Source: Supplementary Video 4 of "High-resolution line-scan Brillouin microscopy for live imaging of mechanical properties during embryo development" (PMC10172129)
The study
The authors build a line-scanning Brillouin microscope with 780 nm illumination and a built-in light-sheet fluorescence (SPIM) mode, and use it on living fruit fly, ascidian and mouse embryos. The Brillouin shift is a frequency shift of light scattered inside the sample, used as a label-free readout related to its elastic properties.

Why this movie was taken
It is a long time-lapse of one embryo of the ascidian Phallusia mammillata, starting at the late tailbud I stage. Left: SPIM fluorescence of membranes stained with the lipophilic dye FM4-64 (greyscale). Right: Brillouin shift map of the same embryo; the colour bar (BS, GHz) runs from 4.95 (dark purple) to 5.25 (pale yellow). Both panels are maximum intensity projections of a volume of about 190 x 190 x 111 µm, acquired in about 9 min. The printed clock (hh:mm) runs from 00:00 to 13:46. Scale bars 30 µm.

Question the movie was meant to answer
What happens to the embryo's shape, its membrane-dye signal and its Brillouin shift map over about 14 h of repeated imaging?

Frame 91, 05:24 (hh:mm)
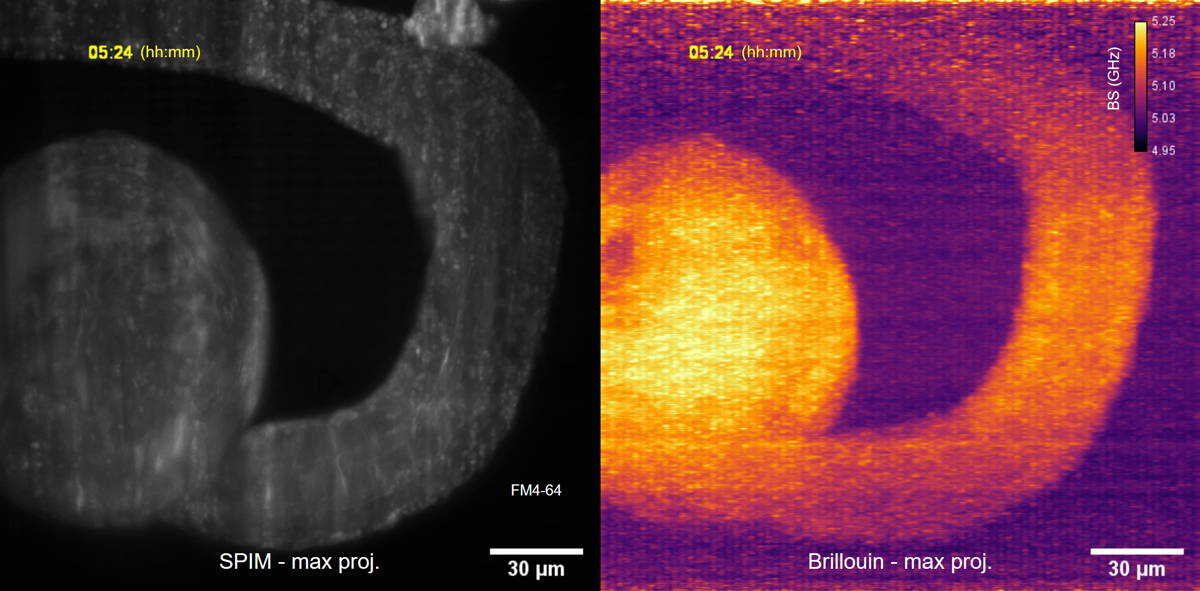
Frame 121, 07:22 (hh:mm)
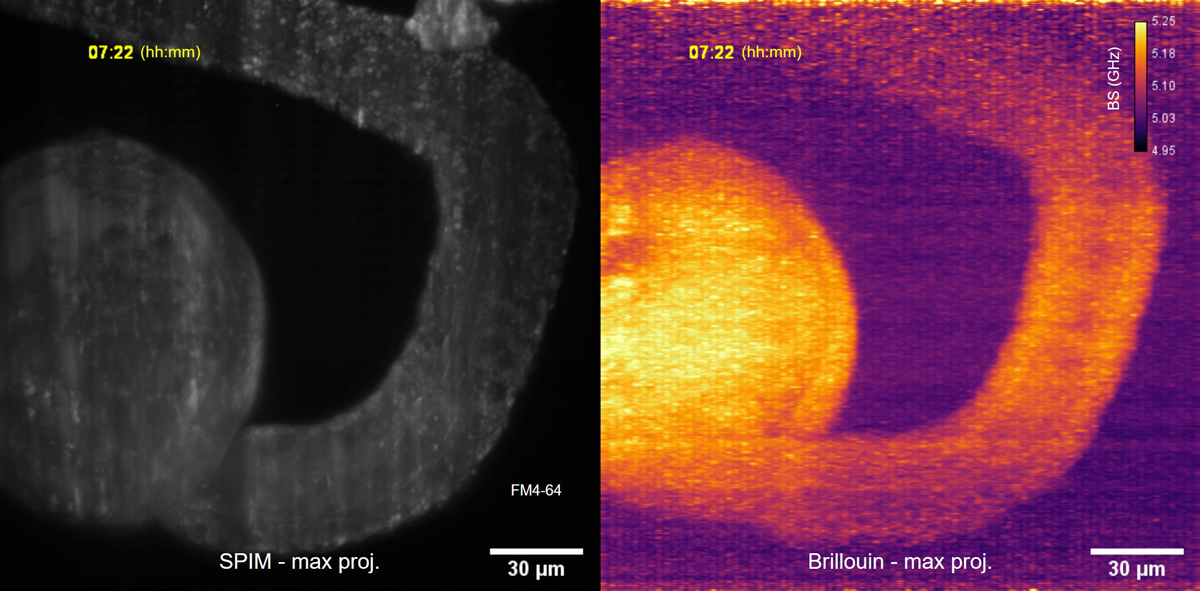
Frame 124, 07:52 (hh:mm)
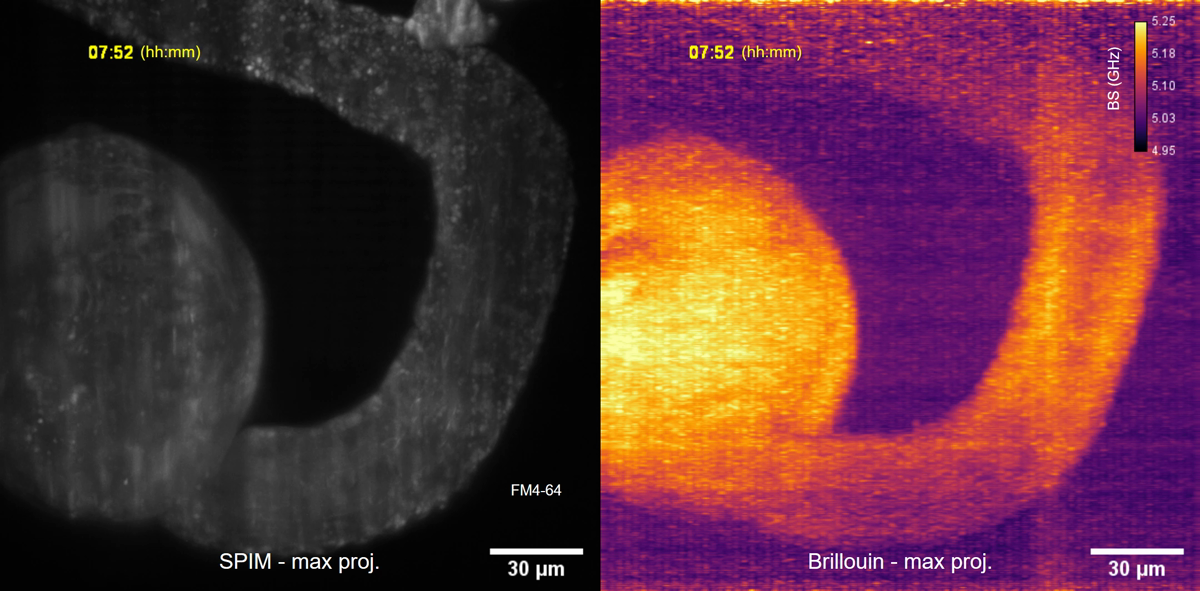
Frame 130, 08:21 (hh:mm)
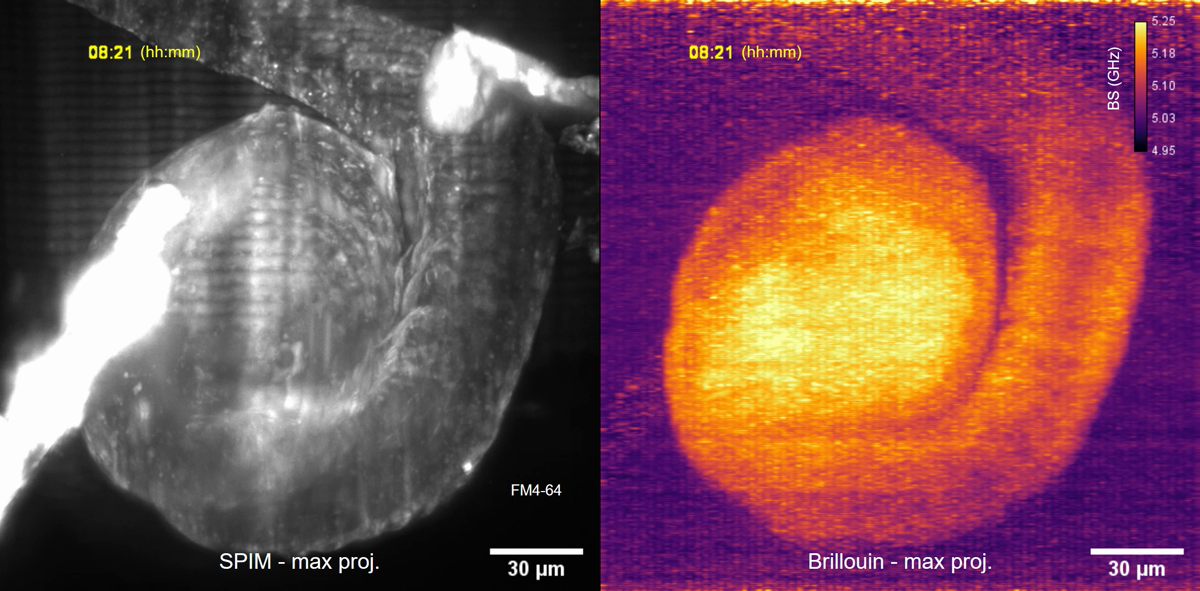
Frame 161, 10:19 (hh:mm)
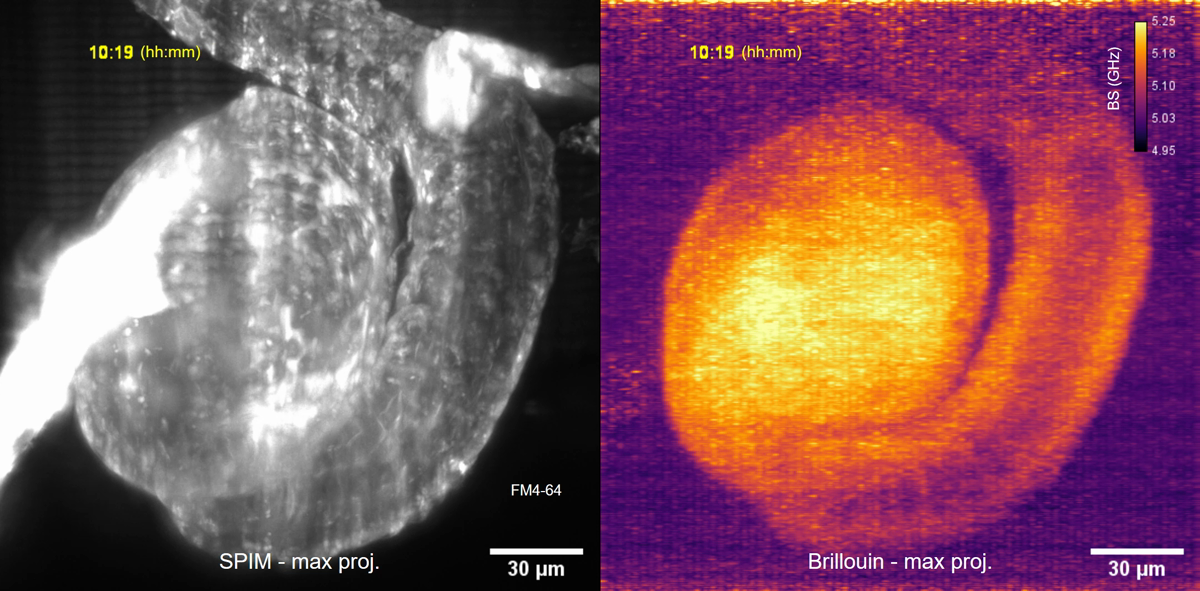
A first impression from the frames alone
The trunk folds onto the tail between two time points, together with FM4-64 brightening. Seen: between 07:52 and 08:21 the trunk moves about 40-50 µm toward a tail that hardly moves. The gap closes to a slit with a wrinkled lining, and tissue, medium and debris all brighten. The embryo closes in the direction of its existing curl. Inference: dye addition or flow is likeliest, but a tonic muscle contraction set off by dye, temperature or handling would also close the curl toward this side. Growth is too slow. All later shape and dye changes follow this event, so the movie is effectively two experiments.

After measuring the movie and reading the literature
Embryo folded mid-movie, most likely by experimenter handling
In one filmed sea-squirt embryo the body jumped about 40 µm onto its own tail in the same half hour that the membrane dye brightened, and just after the microscope scan was jolted, which points to unreported handling such as adding dye, although no record was available to prove it.

What cannot be tested comes first: there is no log, no fast imaging of the interval and no second ascidian run, so the cause is inferred from one event in one embryo.

An ascidian tailbud embryo is curled like a comma, and at late tailbud its tail relaxes while notochord vacuoles appear. Here the gap between trunk and tail opens from 33 to about 53 µm by 05:24 and is then flat until 07:52.

The fold is real, in 1 of 28 intervals. The trunk shifts about 40 µm onto the tail, whose outer edge moves 3 µm, and the gap closes. Volumes take about 10 min every 29 min, so the motion itself was not recorded. It is the same animal: the tail vacuole keeps its place and grows through the event.

Handling is the likeliest cause. Brightness rises unevenly: tail interior 1.3-fold, debris at least 4-fold. Tissue then brightens for hours while the foil fades, which one change of exposure would not give. New dye or dyed debris would, and the earlier fading is a plausible reason for a top-up. Debris now lies on the flank from which the trunk moved; that it pushed is a guess.

Some measurements weaken this. My first foil figure, 11-fold, was inflated by glare; with local background removed it runs from 1.4 to 8.7-fold by column. No surface-first staining of the tail is demonstrable. The medium hardly brightens.

Within-scan jumps, in which the chamber foil moves with the tissue, occur in 2 of 29 time points, 07:52 and 09:20, and a whole-frame shift of about 9 µm at 10:49. None occurs in the first 16 time points, so disturbance begins just before the fold. But the two later ones caused no fold, so a jolt alone is not enough.

Muscle contraction is the main rival. Related embryos flick their tails at this age, unilaterally and repeatedly; this closure follows the existing curl and persists in four time points. A brief contraction that left the trunk stuck remains possible.

The material read (Fig. 3, Extended Data Fig. 1, SI Table 1, Methods, captions, parts of the review file and Reporting Summary) mentions no intervention. The caption cites 'visible tail unfolding' as success; the run ends more closed (16 µm) than it began. Fig. 3 appears to use the first time point, so its values need not be affected.

Reopening at about 4 µm/h after the fold, near the earlier 3.7 µm/h, is only a hint. I judge this an undisclosed handling artefact, and 08:21 should be treated as a break.

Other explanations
1) Muscle contraction set off by dye or handling (~15%). FOR: early tail flicks occur at this age in Ciona (PMC9880257). AGAINST: those are unilateral and recur with bursts tens of seconds apart; this fold closes the embryonic curl (taken as ventral, established knowledge) and stays closed in all 4 time points 08:21-09:50. Not excluded at 29-min sampling.
2) Spontaneous developmental folding (~5%). AGAINST: tails relax at late tailbud (PMC8718802); the gap was opening or flat over 17 time points; coincidence with brightening. One embryo only.
3) Field or stage shift only (~3%). FOR: 3 of 29 time points show scan or frame shifts. AGAINST: tail and foil stay within a few µm while the trunk moves ~40 µm.
4) Different embryo or splice (<2%). AGAINST: vacuole and tail continuity.
5) Exposure, laser or display change as the only cause of brightening (~8%). FOR: two far foil bins rise by about the same factor as the tail interior. AGAINST: debris at least x4, trunk ~x2.4, opposite later trends in tissue and foil. It would not explain the fold.
6) Lasting temperature or salinity change (~3%). AGAINST: medium Brillouin shift unchanged within ~0.01 GHz; a transient is not excluded.

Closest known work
Nearest opened: PMC8718802 (passages), Ascidiella developmental table: late tailbud I-III tails relax and straighten as notochord vacuoles form. Same: slow opening with vacuolation. Differs: no abrupt reversal; another species.
PMC9880257 (passages), Ciona early tail flicks: same age, muscle-driven shape change possible; differs: unilateral, brief, repeated.
PMC10172129 (opened), source: same movie; reports unfolding and viability, not the fold, brightening or scan jumps.
PMC1779769 (abstract only): FM1-43 blocks mechanosensitive channels; no folding, not FM4-64.
PMC9698811 (abstract only): Ciona notochord lumen and osmoregulation; no displacement test.
Left as new: only that this published run contains an undisclosed break; no new biology is established. No matching case came up in the searches made.

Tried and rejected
Foil x11 as proof of dye addition: withdrawn as a number after the local-background test (1.4 to 8.7x by column). Scan jumps as proof of handling: weakened, because 09:20 and 10:49 had no fold. Embryo swap: rejected by vacuole continuity. Whole-field shift: rejected for the fold. 09:20 break as an embryo twitch: rejected, the foil edge jumps too and the SPIM image is intact. Lasting temperature change: medium Brillouin shift flat. Rim-to-core staining: uninformative. Tail Brillouin trend: not interpreted, the vacuole enters the mask.

